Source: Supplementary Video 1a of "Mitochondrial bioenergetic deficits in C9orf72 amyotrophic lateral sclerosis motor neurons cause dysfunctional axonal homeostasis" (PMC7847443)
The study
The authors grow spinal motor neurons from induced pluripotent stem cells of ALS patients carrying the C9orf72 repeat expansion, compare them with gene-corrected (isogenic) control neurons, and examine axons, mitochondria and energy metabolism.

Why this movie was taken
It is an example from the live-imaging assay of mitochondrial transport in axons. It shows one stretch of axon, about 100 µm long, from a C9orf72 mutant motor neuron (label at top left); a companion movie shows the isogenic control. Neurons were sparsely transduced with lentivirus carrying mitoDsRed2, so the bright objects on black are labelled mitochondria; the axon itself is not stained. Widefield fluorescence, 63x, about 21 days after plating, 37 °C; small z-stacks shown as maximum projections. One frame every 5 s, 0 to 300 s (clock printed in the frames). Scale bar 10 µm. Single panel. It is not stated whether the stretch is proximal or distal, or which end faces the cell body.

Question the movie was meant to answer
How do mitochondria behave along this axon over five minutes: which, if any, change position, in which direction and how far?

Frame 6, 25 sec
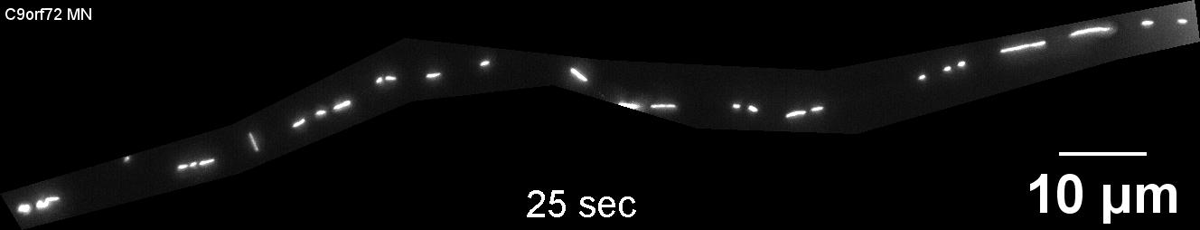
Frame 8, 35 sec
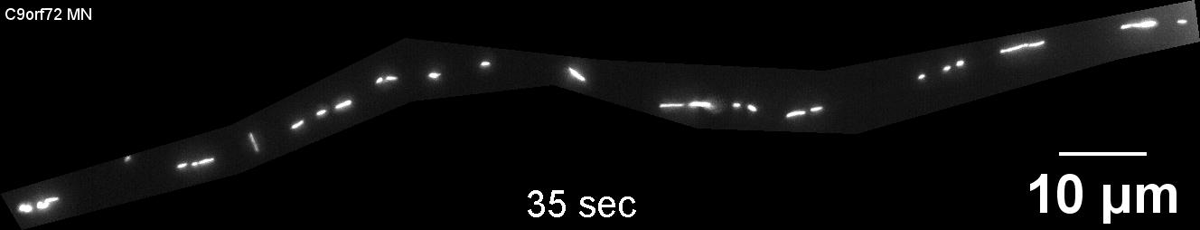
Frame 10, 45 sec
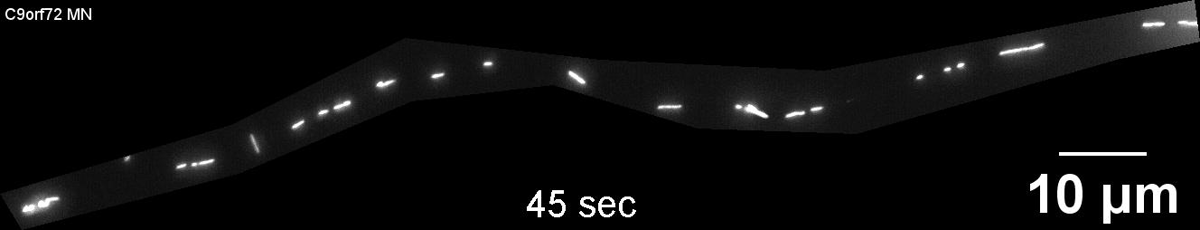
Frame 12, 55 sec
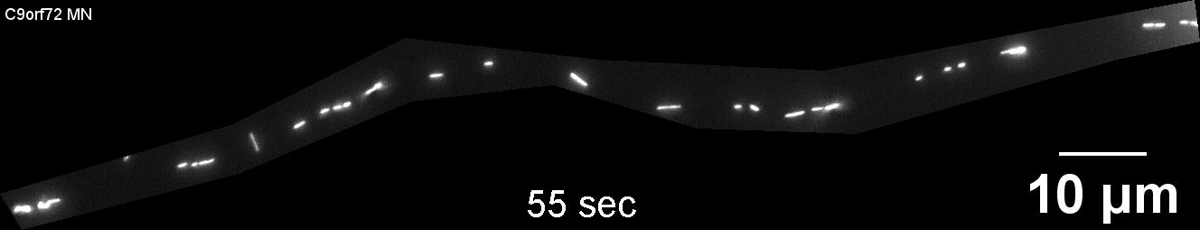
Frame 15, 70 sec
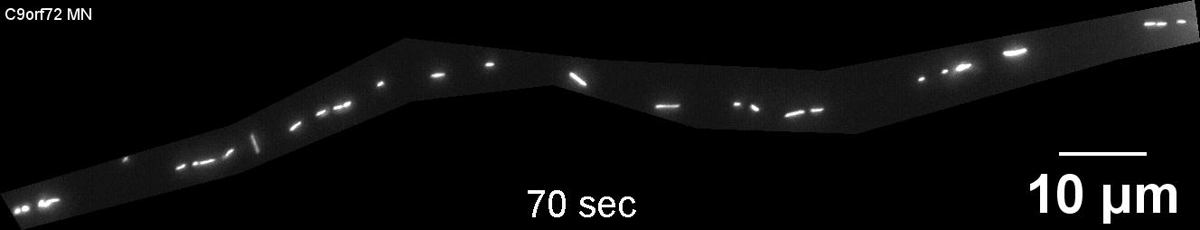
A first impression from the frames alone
A parked mitochondrion held still until a runner passed over it, was displaced, and then shuttled for the rest of the movie. Frames: from 0 to 25 s the rod barely moved. The first runner overlapped it at 30 s. By 35 s the two had separated and the rod sat about 1 µm farther along the runner's direction, where it stayed until about 70 s. After that it shuttled over roughly 2 to 2.5 µm until 300 s, creeping outward to 265 s, snapping back by 270 s and slipping back again at 300 s. Most other parked mitochondria passed by the same runner did not change behaviour. Inference: passing traffic may loosen an anchor or hand over motors, turning a parked mitochondrion into a loosely tethered, motor-engaged one. This would make traffic a regulator of the stationary pool. Caveats: it is one event, the quiet baseline is only 25 s, and shuttling began tens of seconds after the pass.

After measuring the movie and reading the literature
A parked mitochondrion shifts as another passes
In one mutant nerve-cell axon, one parked mitochondrion shifted about 1 µm forward as another passed, held still for half a minute, slid back, and only then began wandering over 2-3 µm; this single case cannot show that the pass caused either the shift or the wandering.

Causation cannot be tested here: the event is one mitochondrion with 25 s of baseline, and there is no clean set of never-passed neighbours.

The event itself is in the pixels. A 2.8 µm mitochondrion in the middle of a C9orf72 axon held within about 0.15 µm SD for 20 s. As a bright runner came up behind, it edged 0.47 µm forward at 25 s, was overlapped at 30 s, and was left about 1.1 µm farther on. This is not drift, since other parked mitochondria do not share its steps. Nor does it look like an identity swap: its length is constant and its dimming matches 10 of 13 others.

What followed is less simple than first read. For 40-65 s the rod was as still as ever. It then slid back, by 85 s, to where it began. Only then did it shuttle, confined to 2.8 µm, with single 5 s jumps up to 2.1 µm. It is the most restless of the 14 tracked.

Did the pass cause this? Of 8 parked mitochondria with a scorable pass by this runner, 2 moved forward at least 0.5 µm, one of them on two baseline points, and only this 1 went on to shuttle. The other 6 shifted 0.16 µm or less. Even the shift could be coincidence, because the rod later made 7 steps of 1 µm or more with no labelled runner near. The pre-pass steps do not differ from the rest (P = 0.42). In favour of some true change of state, windows as quiet as the baseline are rare later (1 of 43), but that change dates to about 70-85 s.

In the isogenic control, 0 of 6 repeatedly crossed mitochondria began comparable shuttling; each made at most one step above 0.5 µm between frames, and there was no net forward push. Two shifted near runners: one by about +0.7 µm around 95-105 s, when two runners crossed it in opposite directions, and one by about -0.5 to -0.9 µm around 150-160 s as a leftward runner arrived and seemed to merge. Neither then shuttled. The PGC1α movies were too crowded.

My reading, as inference: probably a brief mechanical nudge of a weakly held mitochondrion, and separately a restless tethered spell. The paper reports only percent motile. The nearest paper opened shows parked mitochondria slowing movers; another shows fusion and exchange on passing. Neither, as read, reports a parked one set shuttling, and one obvious paper could not be opened.

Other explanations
(a) Passing loosened an anchor or handed over motors, causing lasting shuttling: about 10-12%. For: order in time (1 of 8 scorable passed mitochondria). The 50 µm object, also passed (at about 5 s, no baseline), wandered at 120-180 s (SD 0.37 µm); this could be read either way. Against: delay, return to start, 7 of 8 without comparable shuttling, 0 of 6 in the control.
(b) Unlabelled cargo or another unseen local event at 65-85 s: about 20%, untestable; no later labelled runner crosses the rod in the boosted kymograph.
(c) Stage drift or axon stretching: <3%.
(d) Runner-rod identity swap or fusion/fission: <5%; length and brightness are continuous, the brighter haloed runner continues. Content exchange at small scale is not excluded because early frames are saturated.
(e) Light damage raising motility: about 5%; most other parked mitochondria show no steady rise.

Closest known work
Nearest opened: PMC6579510 (zebrafish in vivo orbital tracking): moving mitochondria pause or slow near stationary ones, which act as roadblocks. Same encounter, but the effect is on the mover; passages read do not report a shift or later shuttling of the parked one.
PMC4705540 (opened; Drosophila): passing mitochondria fuse and exchange content with stationary ones, which reshape. Same idea that a pass changes the parked organelle, in content and size rather than position.
PMC6823667 (opened; review): stationary cargo impedes moving cargo; reservoirs can be mobilised.
PMC13131547 (opened; model): steric collisions of mitochondria in a confined axon make a push physically reasonable.
PMC4695265 (Che 2016, cargos slow crossing stationary organelles): not available; may well describe similar events.
PMC8216566 (abstract only): model with halting and restarting.
Left as possibly new: one example of a parked mitochondrion displaced about 1 µm during a pass and returning; the causal switch to shuttling is not established.

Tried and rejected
Drift, duplicate frames, identity swap, brightness exchange and hidden labelled runners were tested and not supported. The automatic pass detector in the control gave 52 detections but over-counts (adjacent-frame duplicates, stop-and-go runners, wrong direction at the double crossing near 905 px), so it serves only to show no general forward push: mean along direction -0.06 µm; median |shift| 0.14 µm against 0.10 µm at all times (95th percentile 0.50, passes included). PGC1α tracks (24 and 7) include restless objects with window SD 0.3-0.8 µm, but crowding and linking errors prevent use. Objects at 50 and 56 µm were passed by frame 2 and have no usable baseline. At 110.6 µm the runner stopped and merged, so its shift is not scored.

